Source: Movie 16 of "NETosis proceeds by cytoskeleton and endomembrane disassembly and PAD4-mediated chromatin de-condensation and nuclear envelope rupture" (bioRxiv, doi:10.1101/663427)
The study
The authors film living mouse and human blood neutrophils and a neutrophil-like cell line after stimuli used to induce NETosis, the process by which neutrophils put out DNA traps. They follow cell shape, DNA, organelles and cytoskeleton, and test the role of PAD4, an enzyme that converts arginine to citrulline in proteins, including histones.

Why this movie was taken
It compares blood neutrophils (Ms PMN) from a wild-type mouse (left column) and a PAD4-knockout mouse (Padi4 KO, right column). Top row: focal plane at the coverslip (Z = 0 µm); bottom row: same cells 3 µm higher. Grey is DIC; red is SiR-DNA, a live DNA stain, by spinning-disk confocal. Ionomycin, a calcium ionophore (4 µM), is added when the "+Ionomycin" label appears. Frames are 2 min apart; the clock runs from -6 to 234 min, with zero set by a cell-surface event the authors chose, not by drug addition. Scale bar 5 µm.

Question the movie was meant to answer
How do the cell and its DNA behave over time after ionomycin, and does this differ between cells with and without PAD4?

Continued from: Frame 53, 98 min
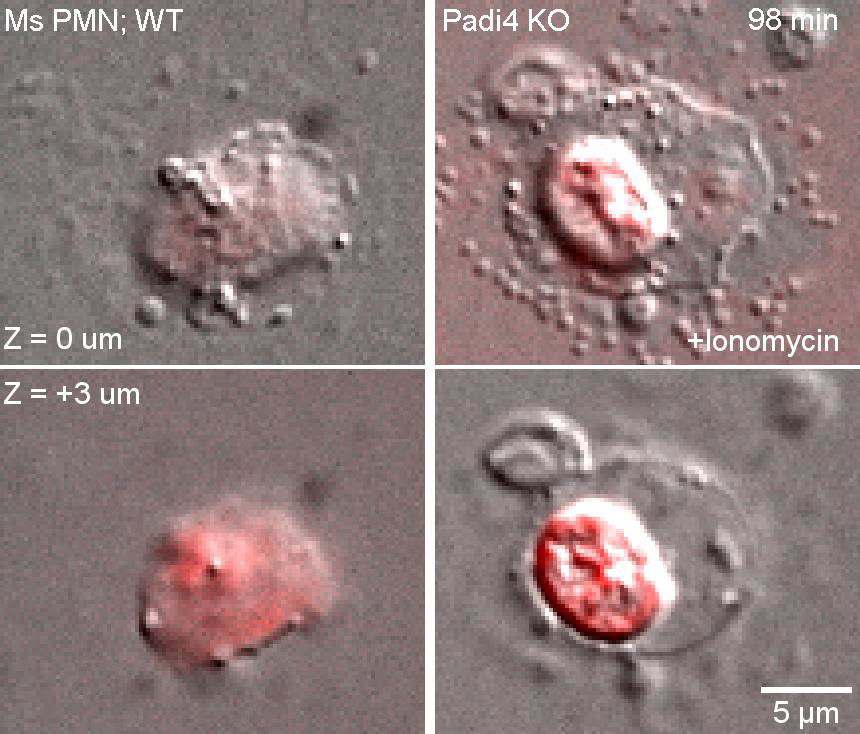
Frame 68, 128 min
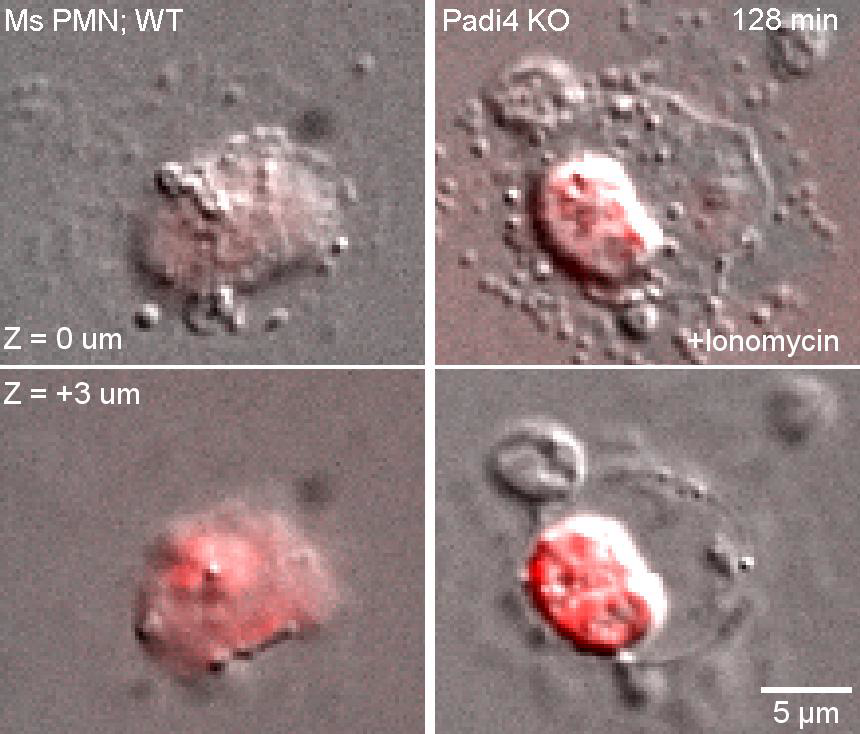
The knockout nucleus now reorganises inside an almost unchanged overall size, in one step between 104 and 106 min, then holds. Its coarse, ridged chromatin gives way to smoother patches, and a shallow notch returns, dividing it into two rounded domains. The shed vesicles and the neighbouring probable red blood cell neither move nor lose sharpness in that step, so the nucleus itself changed rather than the focus. The earlier oval was therefore not a permanent loss of lobes. Late chromatin smoothing can occur without PAD4, but SiR-DNA stays bright and sharply bounded, so the DNA has neither expanded nor escaped as in the wild-type cell.

Over the same period, the ballooned plasma membrane stops enlarging. Its far margin becomes faint and discontinuous 3 µm up by about 114 min, while its basal outline stays put. The membrane has probably become leaky or torn, and the resulting ion change could have altered chromatin packing; a small nuclear rotation could add to the new look. Unlike the wild-type envelope, it has not crumpled.

The wild-type remnant is nearly static, its diffuse DNA still held within the old footprint, so rupture and loosening alone have not dispersed it.

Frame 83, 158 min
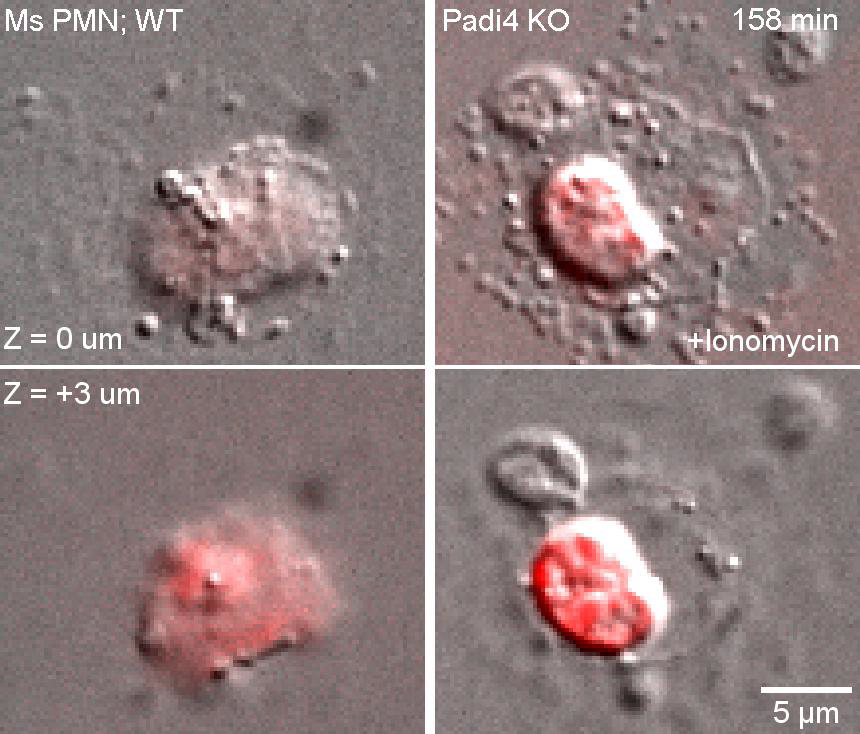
Both neutrophils have reached a nearly static end state, with little left that looks like active cell behaviour. In the wild-type remnant, SiR-DNA stays diffuse and blurred but keeps its outline at both heights, with no strands or cloud spreading beyond the old footprint. Its loosened chromatin has probably expanded as far as its own entanglement, attached membrane and adhesion to the coverslip allow. Still medium may also leave it in place, since nothing pulls on it.

The knockout nucleus keeps its size, shallow notch, bright patchy chromatin and sharp rim half an hour later, so the 104-106 min reorganisation was a single step rather than the start of delayed decondensation. The one slow change is in its ballooned membrane, whose margin grows fainter and more broken 3 µm up while the basal outline largely persists. This supports a leaky or torn membrane slowly sagging. Even with that barrier probably compromised, the main DNA mass stays compact without PAD4, and the faint skirt signal does not clearly grow.

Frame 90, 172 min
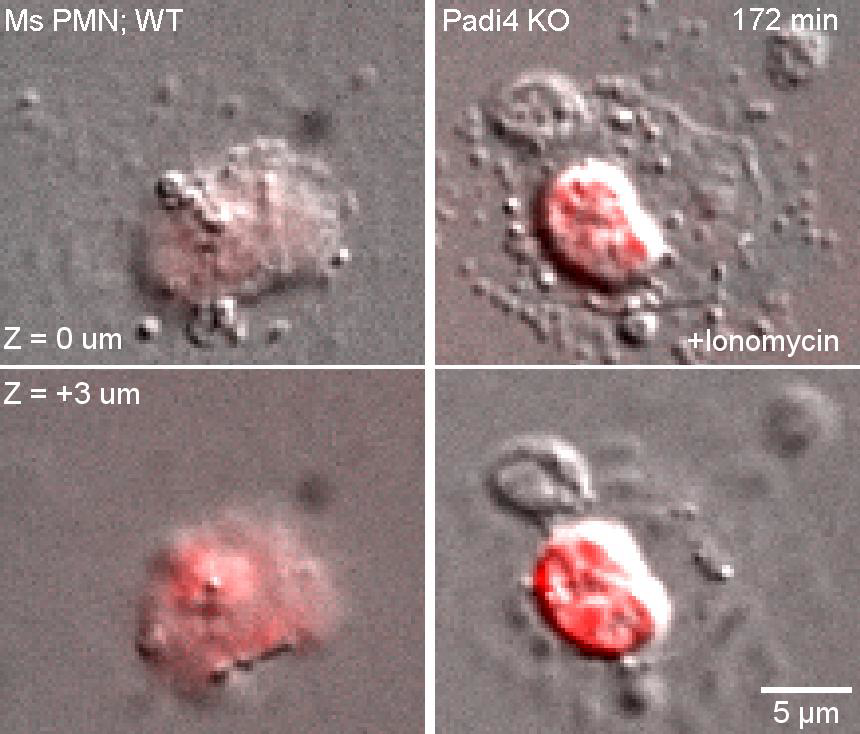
Neither neutrophil takes a new step in these 14 minutes, so the two end states now look stable rather than like slow stages on the way to the same outcome. The wild-type chromatin stays diffuse, fills the same footprint and sheds no visible strands. Its far edge perhaps softens slightly 3 µm up, too little to separate from focus drift. Nothing visible is actively expelling the DNA, so any further spread would probably depend on passive swelling, enzymes cutting the network or fluid flow.

The knockout chromatin stays bright, patchy and sharply bounded in its notched nucleus, with only minor shifts in its ridges. The thin arc of ballooned membrane beside it fades a little more 3 µm up, while the basal folds and shed vesicles hold their places, consistent with continued sagging of a membrane that is probably leaky. Even this long after calcium entry, its nucleus shows no delayed loosening without PAD4.

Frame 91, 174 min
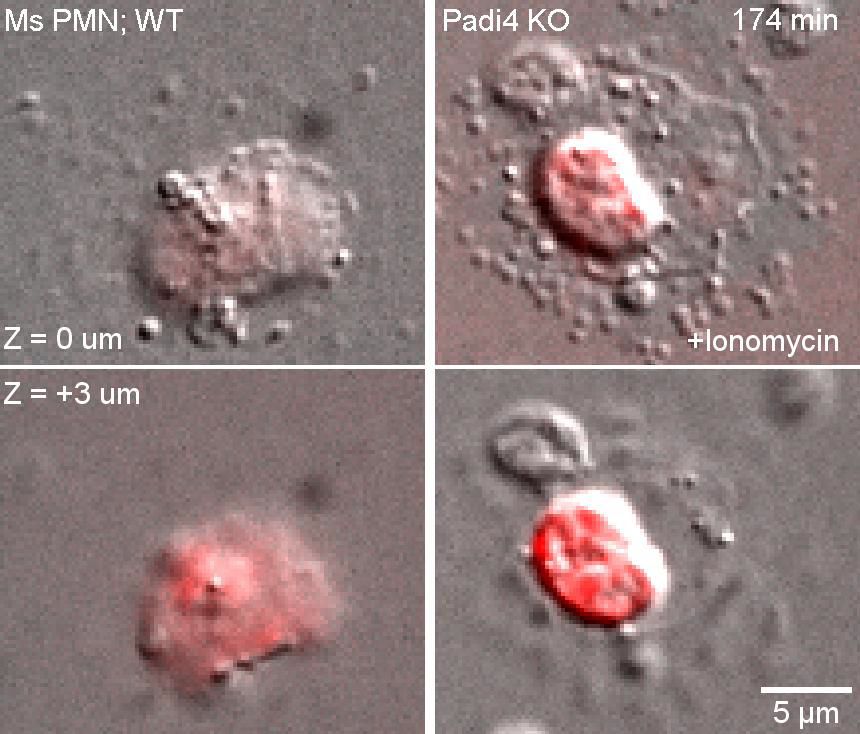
Neither neutrophil takes a new biological step in these two minutes. The knockout nucleus, its shed vesicles, basal membrane folds and the neighbouring probable red blood cell all shift together by about 1.5-2 µm with their spacing unchanged, so the field moved rather than the cell crawling. Even the small vesicles keep their places around the nucleus, which supports the view that they are stuck to the coverslip.

The knockout chromatin stays compact, patchy and sharply bounded. Its slightly paler, altered texture at the coverslip probably reflects a small focus change with that shift, since the DNA 3 µm up is nearly the same. Faint curved membrane is also a little easier to see beside the nucleus in the upper plane, so some of the fading I attributed to sagging may have been focus; the ballooned membrane may have persisted more than I suggested.

The wild-type chromatin remains diffuse and held within its old footprint.

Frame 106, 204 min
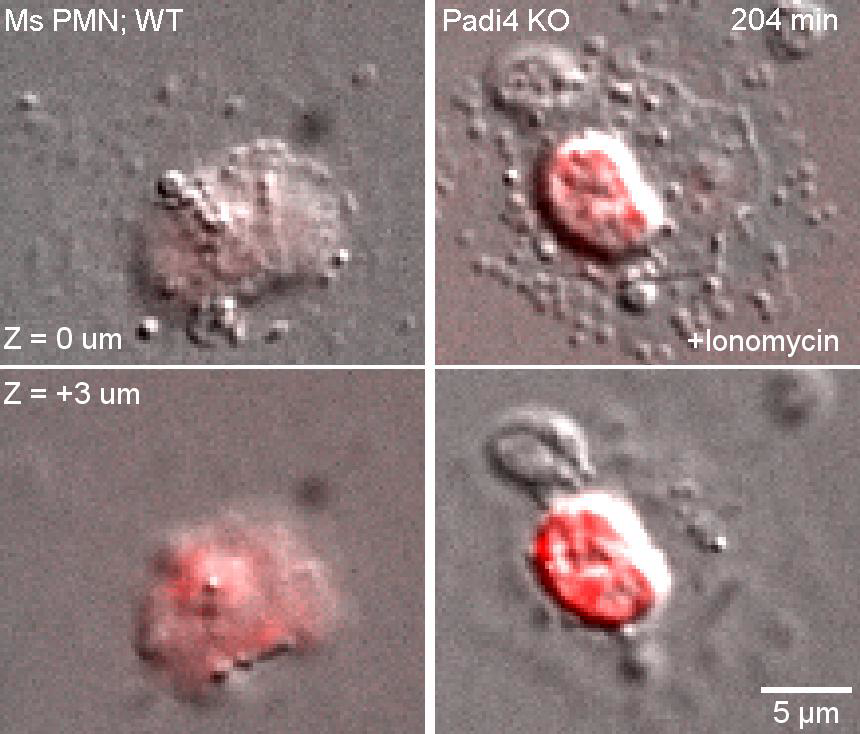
Neither neutrophil takes a new step in these 30 minutes, so both are best read as dead or dying remnants whose DNA state was settled much earlier. The wild-type chromatin stays diffuse and fills the same footprint at both heights, with no strands or spreading cloud. The knockout nucleus keeps its notch, sharp rim and ridged chromatin pattern. This stability suggests that neither the DNA nor its surroundings is being actively rearranged, and more than three hours of calcium exposure has still not loosened knockout chromatin as it did in the wild-type cell.

The only slow change is in the knockout's ballooned membrane, whose faint arc beside the nucleus mostly disappears 3 µm up by about 184 min and does not return, while the nucleus there looks the same. That lends some support again to sagging of a leaky membrane, although such faint contrast is sensitive to focus. The basal folds, shed vesicles and faint SiR-DNA patch in the skirt persist, with no clear growth of the patch.

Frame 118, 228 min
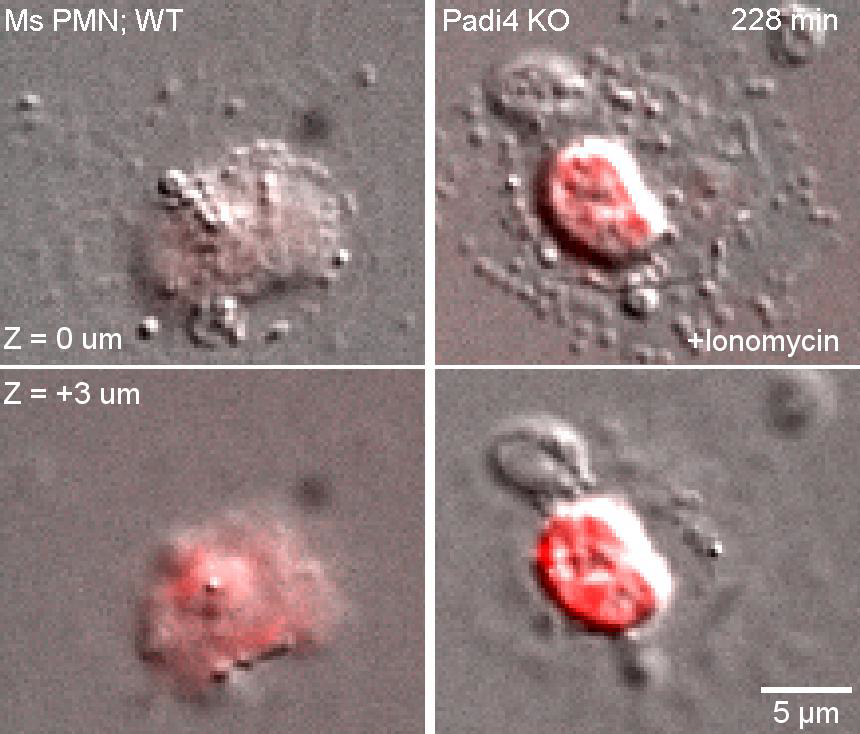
Neither neutrophil takes a new step in these 24 minutes, so the two end states set hours earlier persist almost to the end of the recording. The wild-type chromatin stays diffuse and blurred within its old footprint at both heights, so in this cell loosening and probable membrane rupture have left the DNA in place, perhaps exposed to the medium, rather than as a widely spread trap. The knockout nucleus keeps its notch, sharp rim and the same pattern of dense ridges nearly four hours after ionomycin, which argues against delayed decondensation without PAD4.

At the coverslip, the knockout's skirt still looks slightly paler in SiR-DNA than the glass outside its ring of vesicles. A thin basal membrane probably still covers the glass there and keeps out background dye, even though the upper membrane has probably failed. The faint signal inside the skirt does not grow, which fits stained debris better than continuing DNA leakage.

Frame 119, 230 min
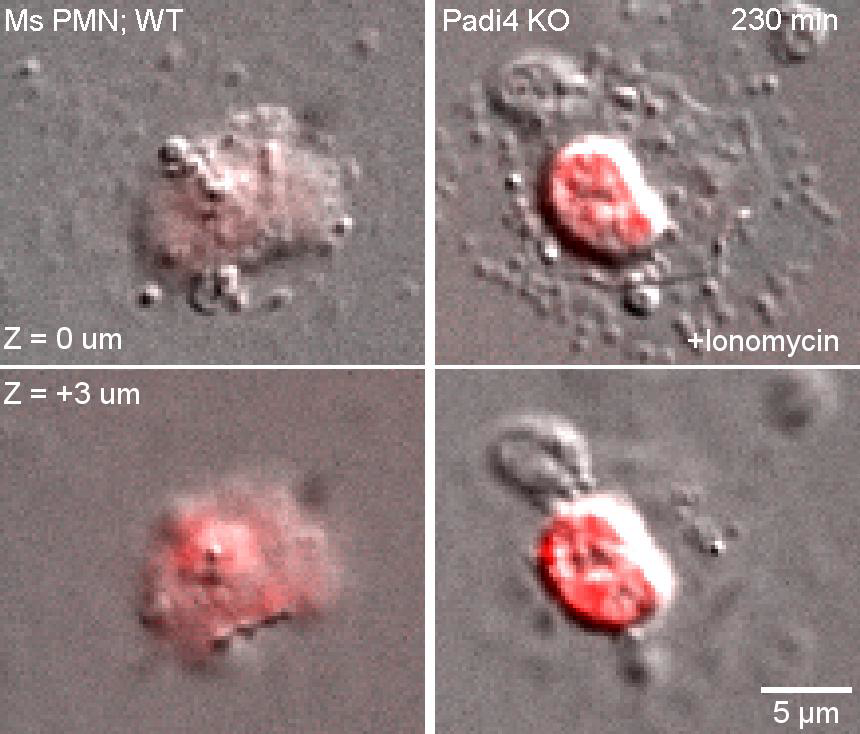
Neither neutrophil takes a new biological step in these two minutes. The wild-type remnant shifts by about 1.5-2 µm, but its DNA, crumpled membrane and scattered vesicles all move together with their spacing nearly unchanged, so the field moved and the dead cell did not crawl.

The loosened chromatin keeps its outline at both heights and trails no strands, which fits an entangled mass still attached to membrane remnants and the coverslip. This is only a weak test of that attachment, because moving the whole field need not create much flow over the cell. The beaded membrane along the remnant's far margin blurs and the DNA at the coverslip looks slightly stronger, probably because focus changed a little with the shift, so neither is evidence of further breakdown or DNA release.

The knockout nucleus stays notched, dense and sharply bounded, still without delayed decondensation.

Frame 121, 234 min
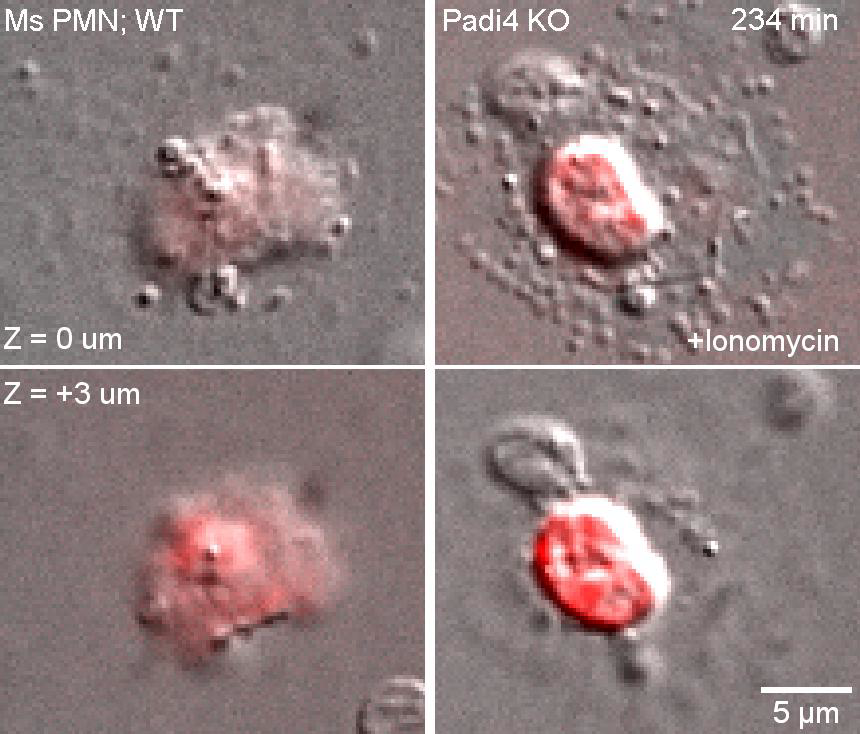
Neither neutrophil takes a new step as the recording ends, so the difference in DNA state persists nearly four hours after time zero. The wild-type chromatin stays diffuse inside its old footprint, while the knockout nucleus remains notched, dense and sharply bounded. In these two cells, calcium was enough for blebbing, vesicle shedding and swelling without PAD4, but only the wild-type cell loosened its chromatin extensively. That fits a PAD4 requirement, though one cell per genotype cannot prove it.

A rounded, ridged body without SiR-DNA signal arrives near the wild-type remnant by 234 min. It is clear 3 µm up but barely visible at the coverslip, so it is probably a blood cell drifting in and still above the glass. It does not touch the DNA, so it says nothing about trapping.

The knockout's slightly paler nucleus at the coverslip, and the clearer beaded strand of probable membrane beside it 3 µm up, accompany a slight shift and probable focus change rather than new breakdown.

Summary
Calcium entering through ionomycin dismantles a neutrophil along two routes: the cortex and plasma membrane fail, and the nucleus may decondense. Before the drug (-6 to -4 min), both cells were spread and ruffling, with sharply bounded ring or lobed nuclei. After addition (-2 min), both bodies compacted; by 0-2 min they blebbed and their lamellae broke into vesicles, probably through loss of cortical actin. The routes then diverged. The wild-type nucleus rounded and its chromatin texture faded by 8 min, probably as PAD4 citrullinated histones. Between 18 and 20 min it probably ruptured, its DNA spreading abruptly past the nuclear rim inside the cell and widening until about 24 min. The cell then swelled until 44 min and collapsed by 46 min, probably through plasma-membrane rupture, and its DNA spread slightly and grew paler. It stayed within the old footprint to 234 min, so no widespread trap was seen. The knockout nucleus lost its lobes, rounding to an oval by 98 min, and regained a shallow notch at 106 min, but its chromatin stayed dense and sharply bounded and its outline shrank. Its membrane ballooned only at about 90-98 min and later faded.

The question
The movie answers partly. It shows clearly how these two cells behave: both compact, bleb, shed vesicles and later swell (-2 to 98 min), but only the wild-type cell's DNA loses its texture (8 min) and spreads beyond its former nuclear rim (20-24 min, and slightly more from 46 min). Knockout chromatin remains compact at 76, 174 and 234 min. This fits PAD4 being needed for extensive decondensation and nuclear rupture but not for early surface breakdown. One cell per genotype cannot establish that, and citrullination was not measured here. A second pair in this study, with an ER dye marking the nuclear envelope, agrees: the wild-type envelope bursts at 44-46 min and the knockout's stays closed. In other work, PAD4-deficient mouse neutrophils given ionomycin also keep lamin B1 and do not decondense (PMC6817590). In this movie, both ruptures are inferred from shape and SiR-DNA spread; because the live dye also stains DNA inside intact cells, it cannot prove that DNA became extracellular.

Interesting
First, the knockout cell ballooned roughly an hour later than the wild-type, whose swelling followed its probable nuclear rupture. Loosened chromatin might add swelling pressure, as proposed for human neutrophils (PMC6138659), or PAD4 might weaken the membrane or cytoskeleton. Low confidence, since cells vary. Test: time swelling and entry of an impermeant dye in many cells, including catalytically inactive PAD4.

Second, the knockout nucleus lost its lobes and shrank without decondensing, then its chromatin abruptly smoothed at 104-106 min as a notch returned. Lobes may depend on cytoskeletal or lamina support, and ion changes may alter packing. Moderate confidence in the lobe loss, low in the cause; rotation could contribute. Test: image lamin, actin and membrane leakage together in three dimensions.

Third, wild-type DNA stayed in its footprint for about three hours after apparent membrane rupture, whereas in another ionomycin-treated mouse neutrophil of this study DNA leaked past the cell edge from about 58 min. Entanglement or membrane remnants may hold it, and spreading may need flow, nucleases or a tear in the right place. High confidence in retention, low in the cause. Test: apply gentle flow or DNase, with an impermeant DNA dye.

